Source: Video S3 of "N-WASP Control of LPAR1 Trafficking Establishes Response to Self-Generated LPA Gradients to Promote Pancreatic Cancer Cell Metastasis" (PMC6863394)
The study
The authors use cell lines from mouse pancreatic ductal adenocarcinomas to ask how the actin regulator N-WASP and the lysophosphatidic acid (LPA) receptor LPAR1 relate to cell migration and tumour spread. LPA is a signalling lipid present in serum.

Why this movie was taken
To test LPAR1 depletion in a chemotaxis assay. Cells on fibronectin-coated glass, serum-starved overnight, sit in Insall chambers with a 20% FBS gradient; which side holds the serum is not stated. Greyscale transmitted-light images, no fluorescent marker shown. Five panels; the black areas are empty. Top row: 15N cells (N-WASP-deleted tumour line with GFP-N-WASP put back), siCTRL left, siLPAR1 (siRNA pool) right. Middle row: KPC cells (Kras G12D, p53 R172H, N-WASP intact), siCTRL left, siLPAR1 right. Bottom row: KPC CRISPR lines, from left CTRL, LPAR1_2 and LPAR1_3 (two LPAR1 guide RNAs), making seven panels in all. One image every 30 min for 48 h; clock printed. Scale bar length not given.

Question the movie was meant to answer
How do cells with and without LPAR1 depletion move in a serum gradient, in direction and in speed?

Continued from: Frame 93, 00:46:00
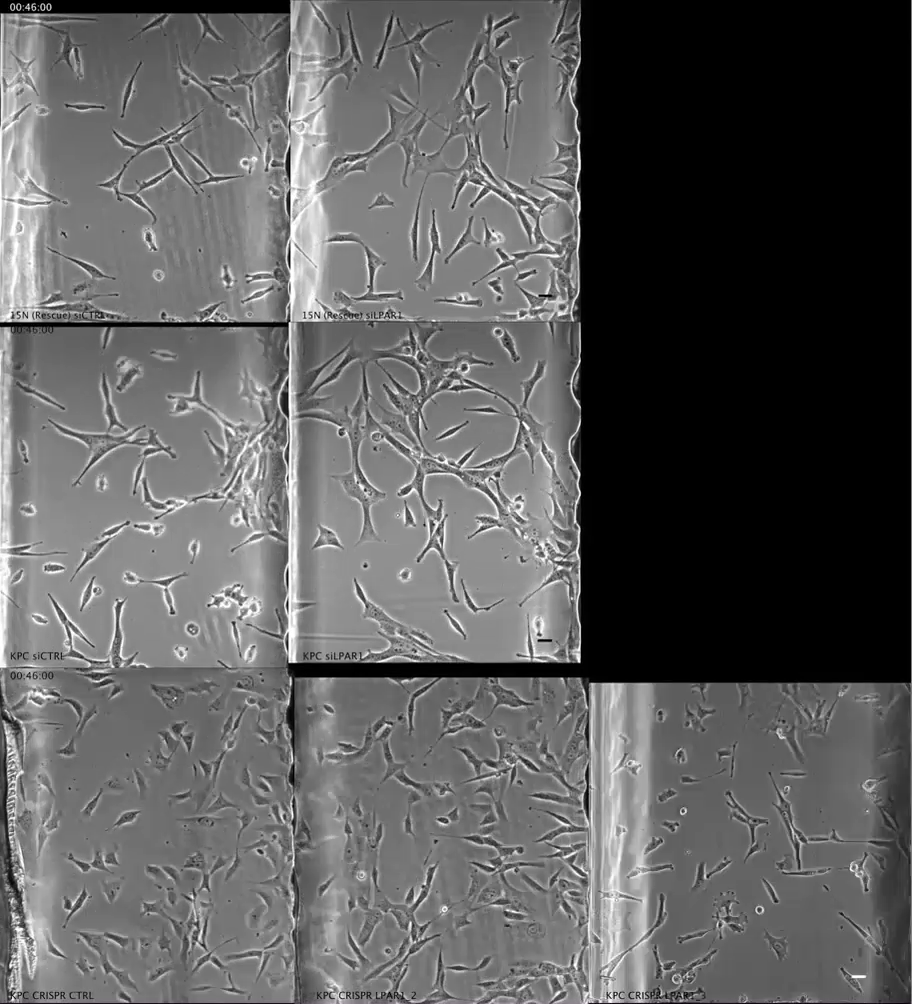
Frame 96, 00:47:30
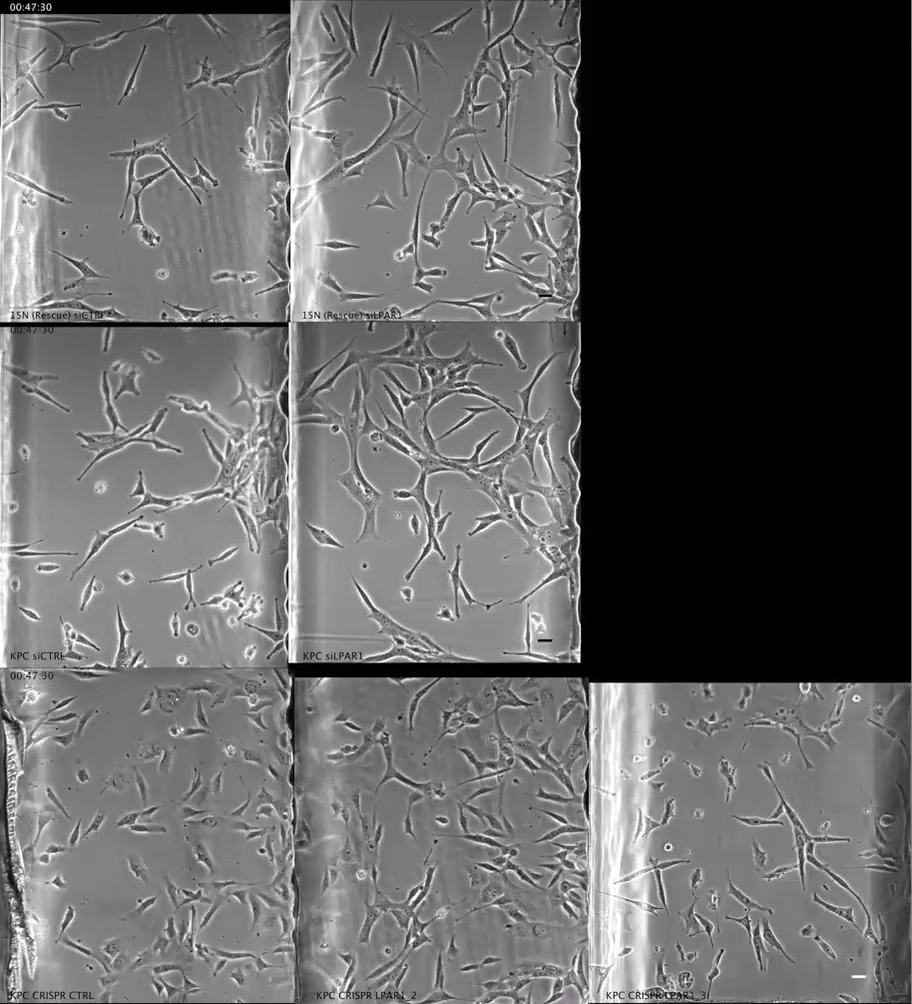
The LPAR1_3 cells are rebuilding their contacts and shapes within half-hour steps, so protrusion and adhesion turnover remain fast with the receptor targeted. The long, straight process toward the bridge edge was gone by 46:30. The branched group then put out a shorter process and gained contacts with an approaching branched cell and, by 47:30, a curved spindle. The bleb-ringed cluster low in the bridge gave way to spread, branched cells by 46:30, so my apoptosis reading was probably wrong; retraction or post-mitotic respreading fits better.

A KPC siLPAR1 cell near the bridge edge became a sphere, then a tight doublet, then an irregular pair beginning to flatten, very probably a division. The ring and thick cord in that panel persist, so those contacts hold longer.

The 15N siCTRL linked group has partly opened and drawn into a tighter arch, as expected when contraction breaks weak contacts. No panel has a clear net drift in these last hours, the KPC controls included, perhaps because linked and crowded cells are no longer free to follow a gradient.

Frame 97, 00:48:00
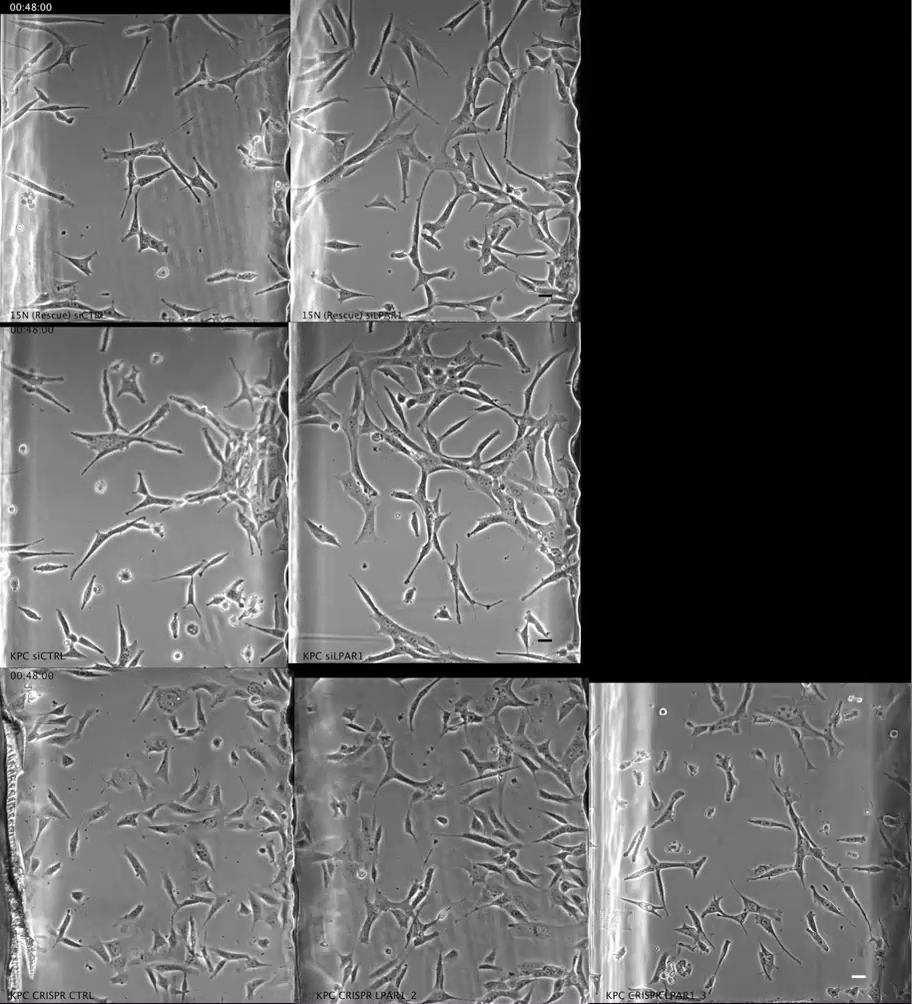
The tumour cells end the assay still building and breaking contacts without a visible shared heading. In LPAR1_3, the side arm of the branched group has become a separate spindle lying slightly farther out, so it was probably a neighbouring cell crawling free. The curved spindle that had just joined also appears to have let go, while a cell near the opposite bridge edge has extended a flared tip. Traction and protrusion are evidently still active with the receptor targeted. The rounded, granular cluster low in the bridge has not moved or spread, which favours dying cells over mitotic rounding.

In KPC siLPAR1, the irregular bright pair near the bridge edge has flattened into an elongated shape touching a spindle, which supports division followed by respreading. The thick cord and ring persist. A refractile 15N siCTRL cell below the arch has also spread.

After 48 h, both control and depleted cells visibly move, divide and link. Tracked over the whole assay, KPC siCTRL cells advance toward one bridge edge by about 13% of their path and KPC siLPAR1 cells by about 5%, at the same speed. That points to weaker steering rather than weaker motility, but the 15N and CRISPR panels do not repeat it.

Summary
The pancreatic tumour cells crawl as single mesenchymal cells: actin pushes protrusions out, integrins hold fibronectin, and contraction retracts the rear. Serum LPA acting on LPAR1 could bias where protrusions form, though other serum factors may also drive movement. At 0 h the cells were sparse and pointed in many directions. Over the first 4.5 h they swapped protrusions, parted from neighbours and divided, with or without LPAR1 depletion. Many 15N siLPAR1 cells were compact around 8.5 h but mostly elongated by 21 h. From about 9 h KPC siCTRL cells drifted weakly toward one bridge edge, most strongly at 21–25 h. KPC CRISPR CTRL cells spread from a crowded corner into open ground between 9 and 21 h, and LPAR1_2 cells also became denser. By 39 h KPC siLPAR1 cells had joined into a mesh, which became cords and rings by 48 h. Controls linked too, and KPC siCTRL formed a dense bundle beside the edge they had drifted toward. As density and contact grew, drift faded and linked cells moved less.

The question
The movie suggests weaker steering at unchanged speed in one comparison only. Automated tracks across half-hour gaps put the net advance toward one bridge edge at about 13% of path length in KPC siCTRL and 5% in KPC siLPAR1 (95% intervals about 10–18% and 2–9%), with equal step lengths. The other pairs do not repeat it: 15N siCTRL −2% and siLPAR1 5%; CRISPR CTRL 2%, LPAR1_2 7% and LPAR1_3 4%. Speed has no consistent effect either: 15N siLPAR1 cells moved about 40% further per step than controls, and both LPAR1 guide lines about a quarter less than CRISPR CTRL, where crowding makes links less reliable. Depleted cells move, repolarise and divide (04:30, 08:30, 21:00), so normal LPAR1 levels are not needed for basic motility; residual receptor was not measured. Each condition is one field and the serum side is not stated, so chemotaxis is the likely but unproven reading of the drift. Losing direction but not movement would match melanoma cells with LPAR1 blocked (PMC4196730).

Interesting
First, KPC siLPAR1 and 15N siLPAR1 cells form extensive branched networks by 48 h. Depletion might strengthen contacts or weaken dispersal, but density differs and controls link too, so my confidence is low. Density-matched cultures, cadherin staining, myosin inhibition and siRNA-resistant LPAR1 rescue would test this.

Second, 15N siLPAR1 cells start more compact than controls and recover by 21 h, yet move further per step even while compact. Slow recovery from transfection or starvation, or fading knockdown, could explain the shape, and smaller, less adherent cells may simply crawl faster. The shape change is fairly clear, its cause is not; individual siRNAs, rescue and LPAR1 measurements over time would help.

Third, cells accumulate beside one bridge edge in KPC siCTRL and 15N siLPAR1. Tracked drift supports some directed movement in KPC siCTRL, and in 15N siLPAR1 around 21–25 h, but serum may also raise division or survival there, and crowded cells may break down LPA and reshape the gradient, as melanoma cells do (PMC4196730). The accumulation is moderately clear, the mechanism speculative. Nuclear tracking with division and death counts, a uniform-serum control and a reversed gradient would separate these.

